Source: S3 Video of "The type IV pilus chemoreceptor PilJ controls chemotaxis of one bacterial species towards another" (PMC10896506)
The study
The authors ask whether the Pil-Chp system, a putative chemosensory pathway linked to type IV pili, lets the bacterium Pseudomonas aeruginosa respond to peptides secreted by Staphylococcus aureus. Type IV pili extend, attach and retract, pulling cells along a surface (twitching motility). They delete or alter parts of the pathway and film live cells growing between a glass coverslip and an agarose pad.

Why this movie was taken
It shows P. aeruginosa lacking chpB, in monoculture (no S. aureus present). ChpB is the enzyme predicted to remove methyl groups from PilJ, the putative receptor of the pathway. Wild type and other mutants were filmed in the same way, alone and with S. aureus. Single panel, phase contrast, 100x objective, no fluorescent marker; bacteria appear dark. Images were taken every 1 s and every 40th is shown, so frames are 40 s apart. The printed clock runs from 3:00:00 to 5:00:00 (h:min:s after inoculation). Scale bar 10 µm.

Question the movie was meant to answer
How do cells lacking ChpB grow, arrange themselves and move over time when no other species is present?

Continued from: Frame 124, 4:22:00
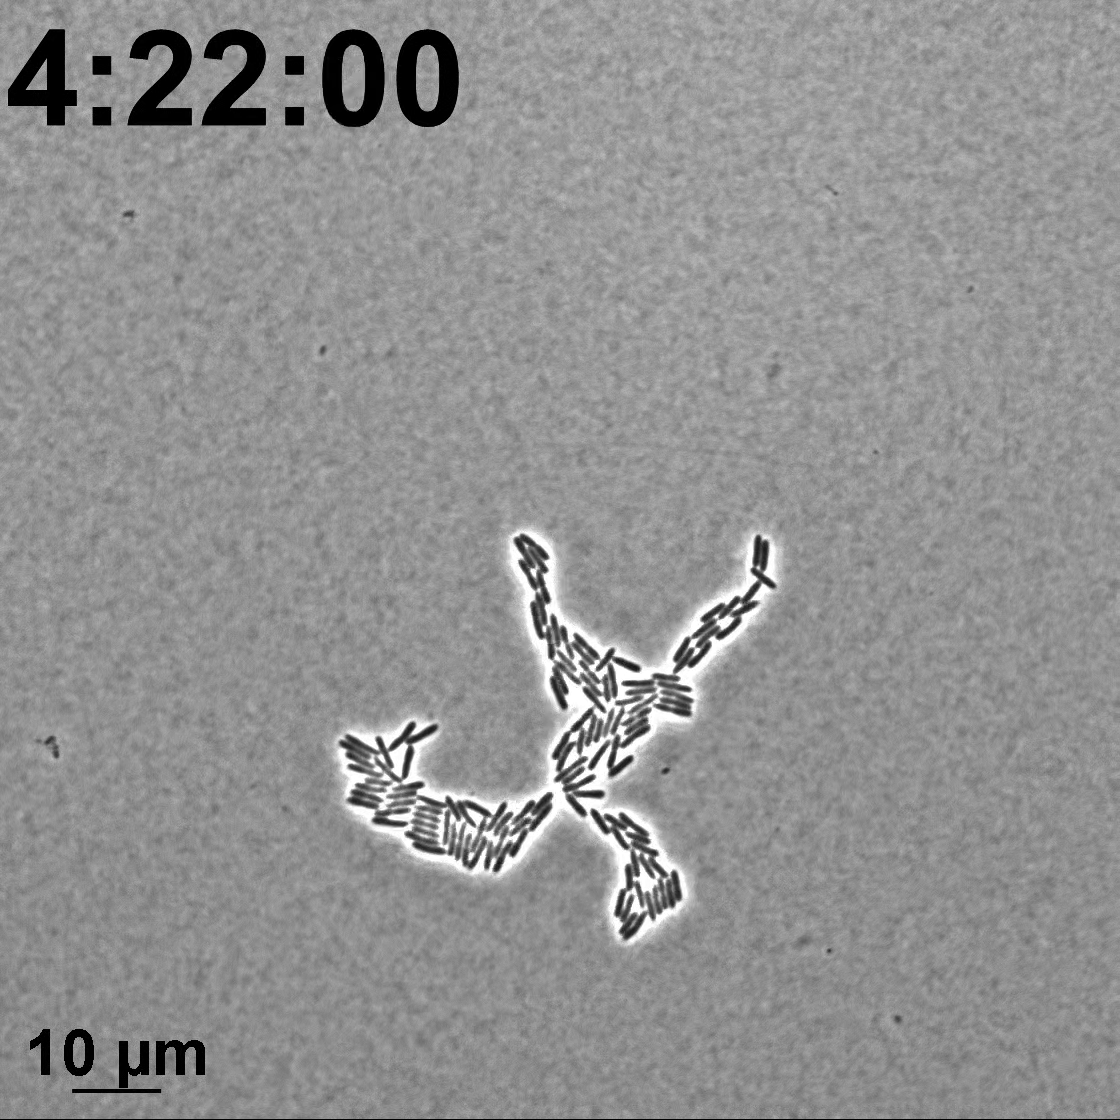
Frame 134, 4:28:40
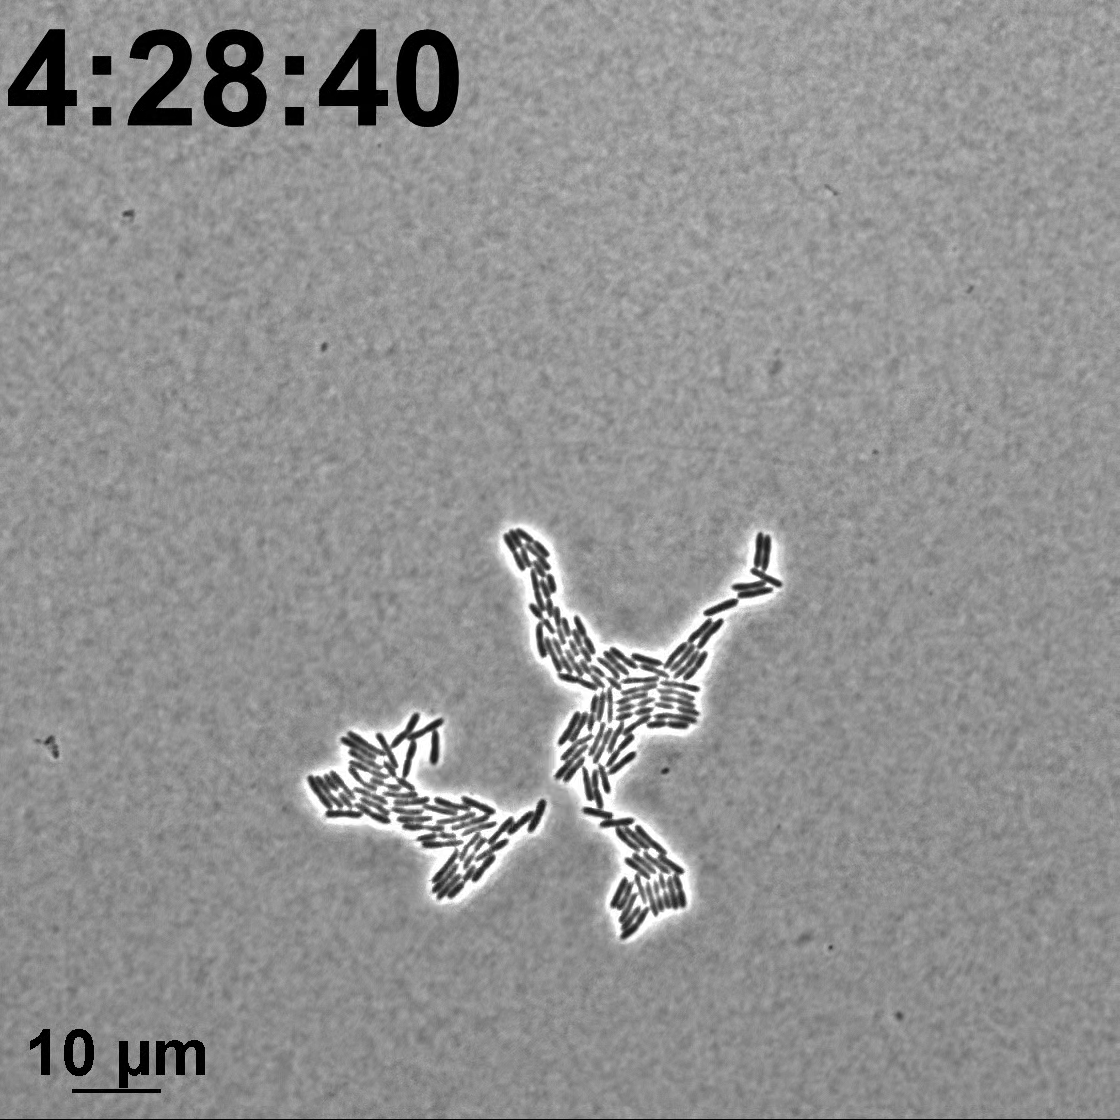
The *chpB* mutant cells now move back and forth across the colony's weakest junction, so the bridge to the first arm does not hold. It thins to a single file by 4:23:20, parts by 4:24:00 and gapes about 5 µm by 4:24:40-4:25:20. Within the next 40 s rods extend from both sides and nearly or fully close it; the contact lasts until 4:28:00, but about 3 µm is open again by 4:28:40. The forked branch likewise parts from the body by about 2 µm at 4:28:00 and is reached again 40 s later, as its two rear rods slide apart into file. Such reversals fit twitching, probably with pilus activity switching between poles, rather than one-way growth pressure.

Inside the arm, the crosswise stacks break up from 4:24:00 and rods turn lengthwise, feeding a new flank tongue and a tip extension of several micrometres. One rod lies alone in its notch at 4:24:00, then probably rejoins neighbours by 4:25:20.

The upper packet's stalk thins to end-to-end rods while its tip stays put, so withdrawal toward the body, not only tip pulling, can stretch these links. Meanwhile, rods close the hole beside the fourth arm.

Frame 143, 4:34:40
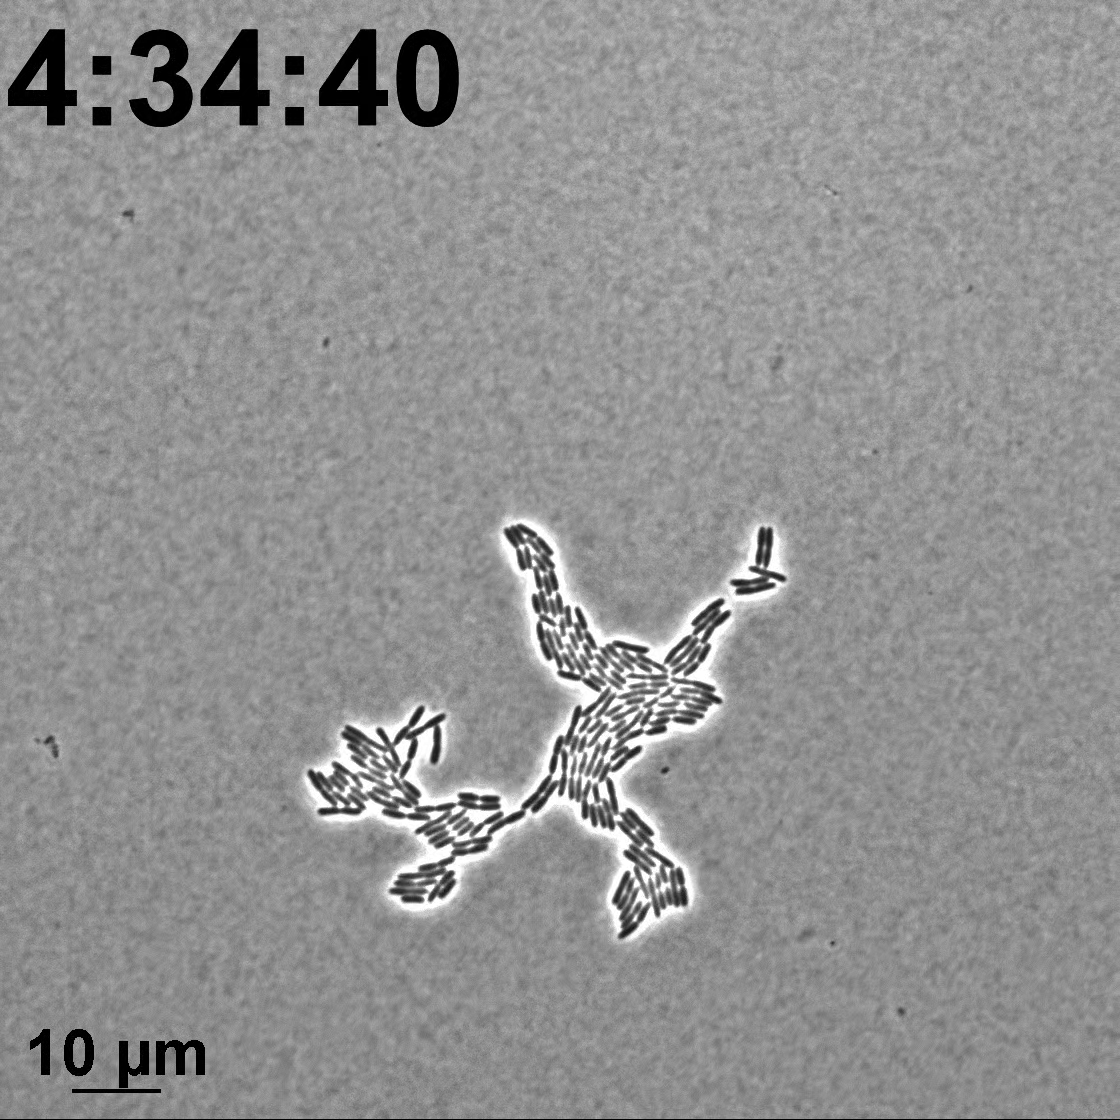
The *chpB* mutant cells reconnect the first arm and this time keep the link, but the weak points move elsewhere. A rod spans the gap by 4:29:20 and the bridge persists, usually one or two cells wide. Meanwhile the arm's middle thins by 4:30:40, and the flank tongue breaks away by 4:32:00 as a packet of about half a dozen rods. The packet's cells turn side by side, stay apart for at least 80 s, then are rejoined by a few rods by 4:34:40. Cells drawn toward the body while tongue cells move outward could open such gaps, probably through opposing pilus pulls, though pole reversals would also fit.

The upper packet hardly moves while rods in its stalk withdraw, approach again and leave a gap, supporting back-and-forth motion on the body side. In the main body, rods align into a denser strip, extend its flank by about 3 µm and thicken the neck to the forked branch. The fourth arm's tip has stalled. Groups can separate without *S. aureus*, but most still reconnect.

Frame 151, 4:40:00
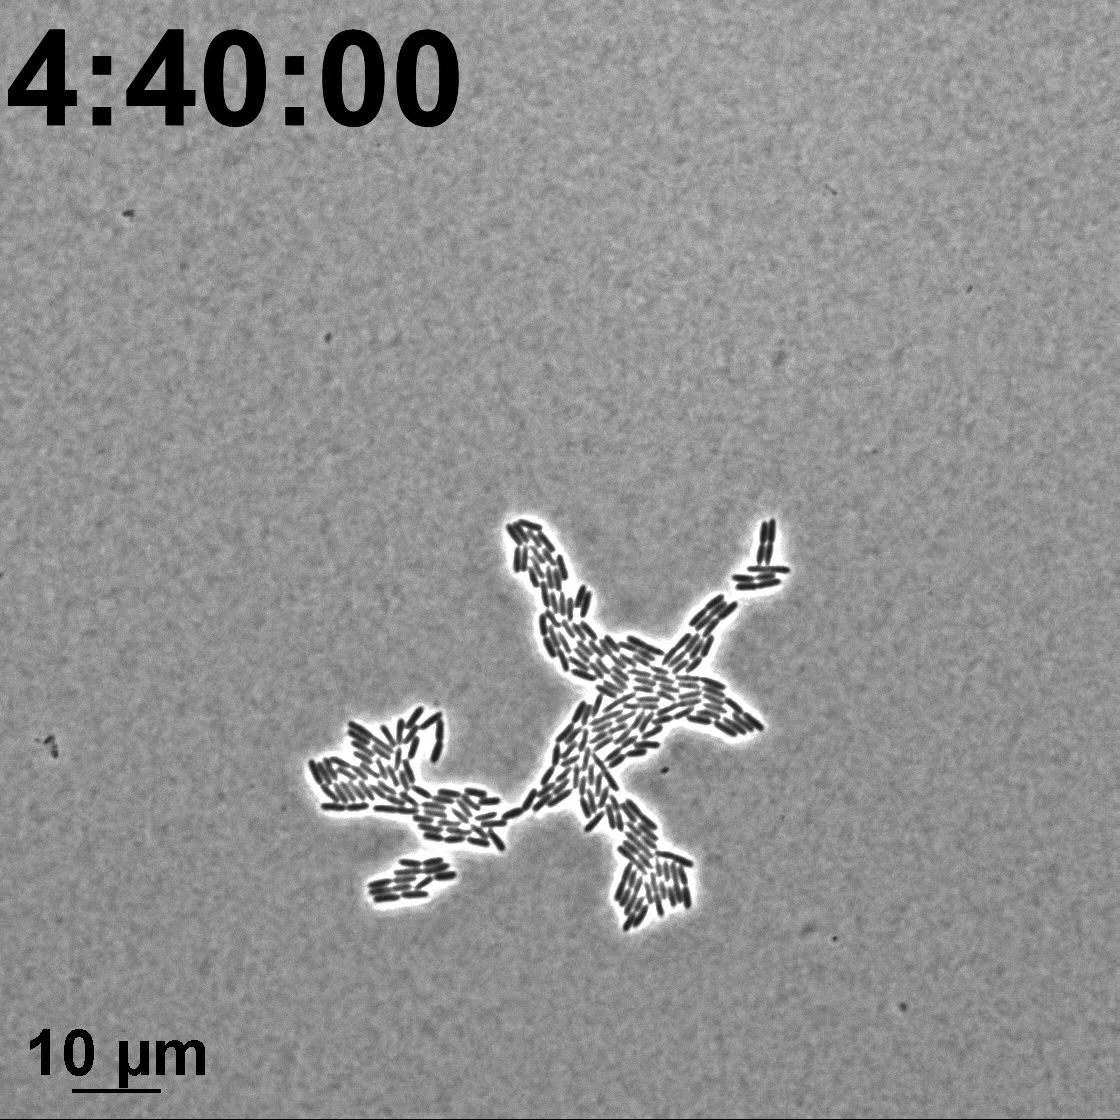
The *chpB* mutant cells let the first arm's tongue separate again, this time for longer, mainly because linking rods withdraw. The packet stays put while its link thins to about one rod by 4:36:40 and is gone by 4:37:20, as cells gather in the arm's middle. The arm itself is briefly cut off from the body: its bridge parts by about 3 µm at 4:36:00 and is spanned again by a thin file of rods 40 s later. After 4:38:00 the free packet, now roughly ten rods, slides from a compact stack into a longer raft, its tip advancing about 2 µm by 4:39:20. It remains apart for at least 160 s, about twice as long as before, and with no push from the arm its own pili probably drive this. The gap is under 2-3 µm, within pilus reach.

The main-body flank that lengthened earlier now bursts into a fifth arm. It hardly moves until 4:38:00, then bends and advances about 5 µm in two minutes, too fast for elongation alone. Body rods loosen and realign toward the forked branch, while a pair splays from the stalled fourth arm. The upper packet barely moves. Without *S. aureus*, cells still separate as groups, not as lone explorers.

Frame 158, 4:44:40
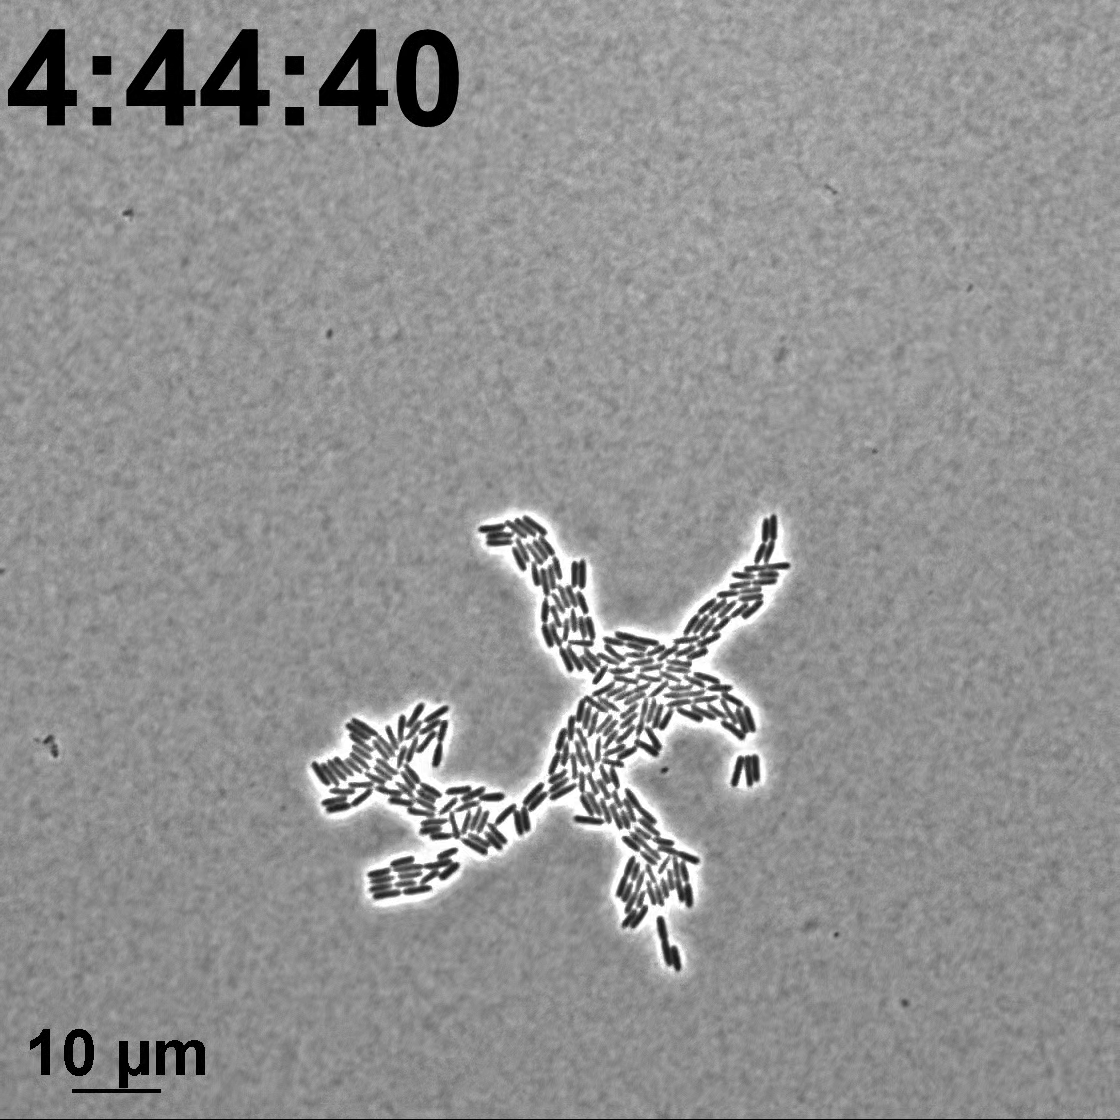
The *chpB* mutant cells now leave the edge in much smaller groups, the nearest thing yet to individual escape. The fifth arm hooks round until its tip is nearly single file at 4:41:20. By 4:42:40 two or three of its rods lie about 2 µm beyond it, and they turn side by side and stay apart for at least two minutes. At the forked branch, a few rods slide out after 4:42:40, gain about 4 µm by 4:44:00 as a gap opens behind them, then stall. Growth cannot push cells across open gaps, so their own pili probably pull them.

Elsewhere cells reconnect. Stalk rods move outward and rejoin the upper packet by 4:42:40, while the packet itself hardly shifts. The first arm's bridge breaks at 4:40:40 but is spanned again within a minute or so, and its free packet now lies almost against the arm. The fourth arm's stalled tip bends outward about 3 µm by 4:44:00. Without *S. aureus*, cells split off, but stop within micrometres of their neighbours.

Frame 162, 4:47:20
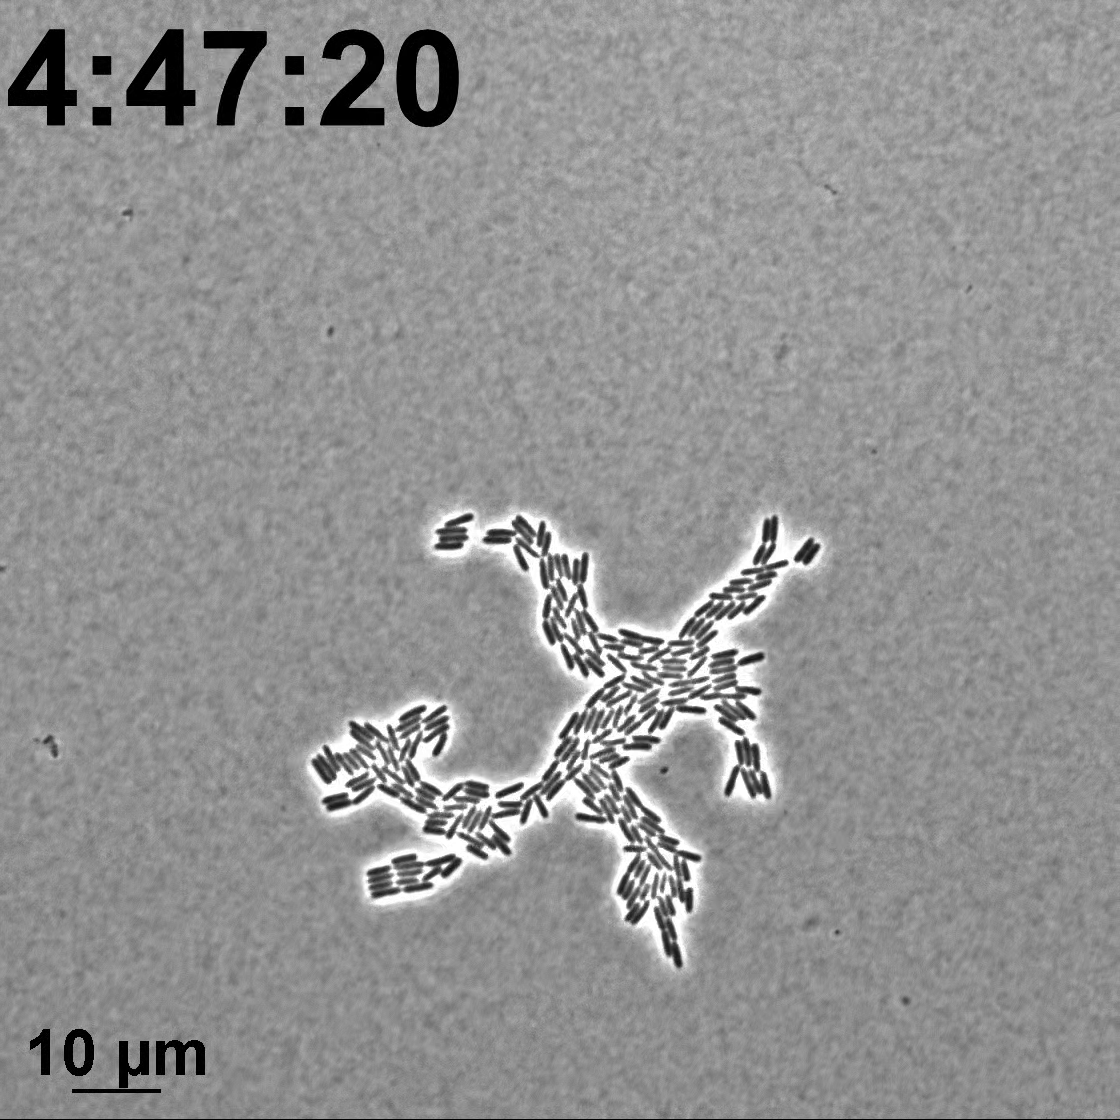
The *chpB* mutant cells keep shedding small groups from the arm tips while older escapees are caught up by cells behind them. At the fourth arm, little moves until 4:45:20. The tip then draws out to almost single file by 4:46:40, and by 4:47:20 about four rods sit side by side, some 2 µm beyond the arm and about 5 µm past its old tip. A pair also peels from the side of the upper packet by 4:46:00 and is free by 4:47:20, while the packet's end rods stay still. Such selective movement points to these cells' own pili, probably pulling on the surface.

Reconnection comes from the colony side. Fifth-arm rods reach the detached trio by 4:46:00, and forked-branch rods close the gap behind its spur, whose tip barely moves. The first arm's bridge parts at 4:45:20, is spanned within 40 s and thickens. Body rods meanwhile fan outward beside the fifth arm. Without *S. aureus*, cells leave as pairs or small groups, but still settle within a few micrometres.

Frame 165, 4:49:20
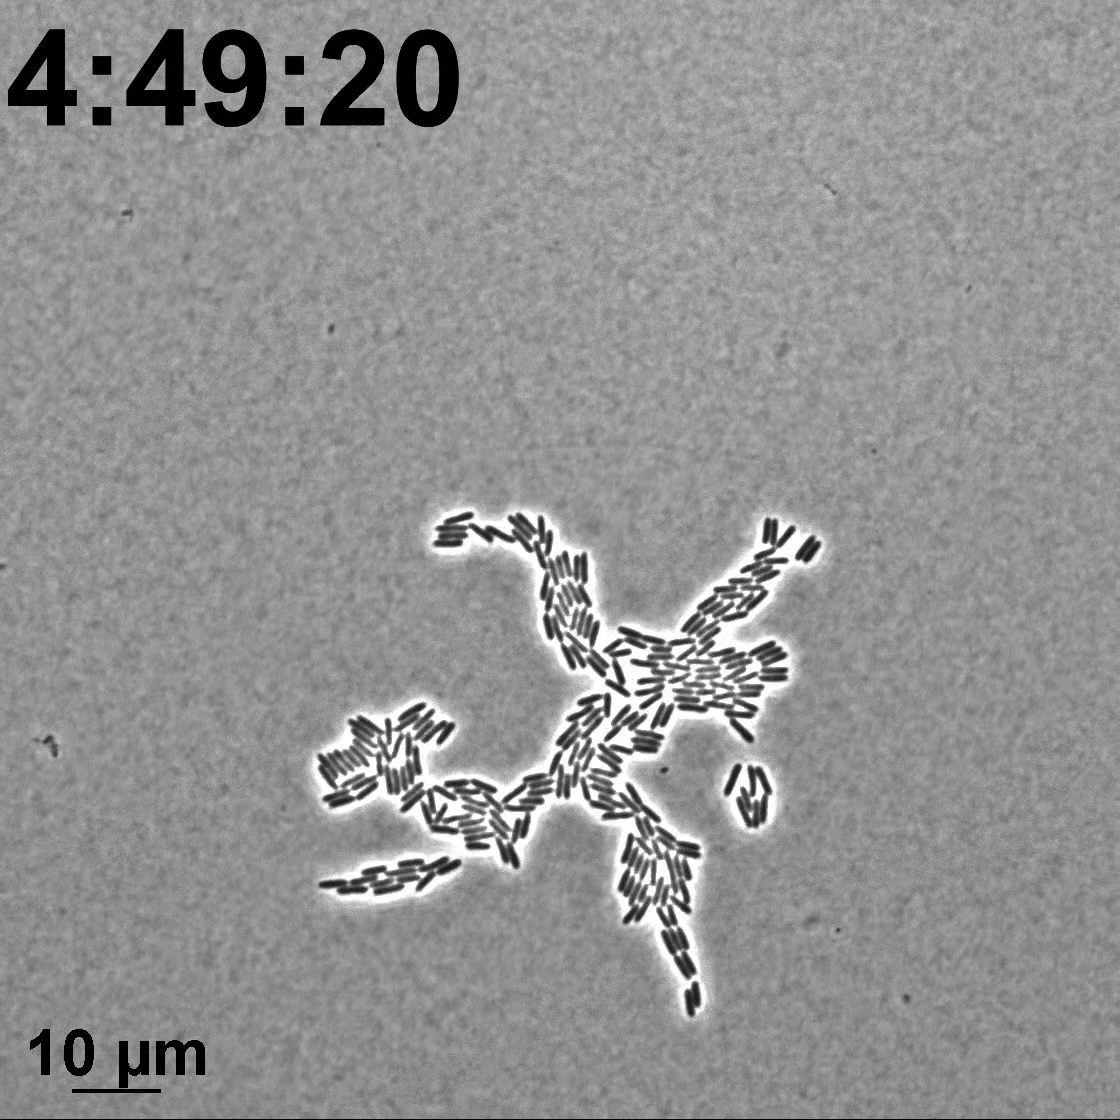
The *chpB* mutant cells now release larger groups, and these groups keep moving once free. The fifth arm parts by 4:48:00, and its end, about seven rods, slides some 3 µm from its old position by 4:48:40, then stops with a 2-3 µm gap behind it. The first arm's free packet hardly moves until 4:48:00, then its front advances about 5 µm, mostly in the last 40 s, while its rear rods stay beside the arm. The packet lengthens because rods slide past one another, probably with pili at the front pulling harder than rear cells that still grip the surface or each other.

The forked branch's end pair also lunges about 5 µm after 4:48:00 and almost breaks free. Fourth-arm rods reach the stationary packet by 4:49:20.

Body rods fan out about 3 µm further as gaps open across the body's middle, so outward pulling may now strain the core as well. Without *S. aureus*, the cells still travel with companions.

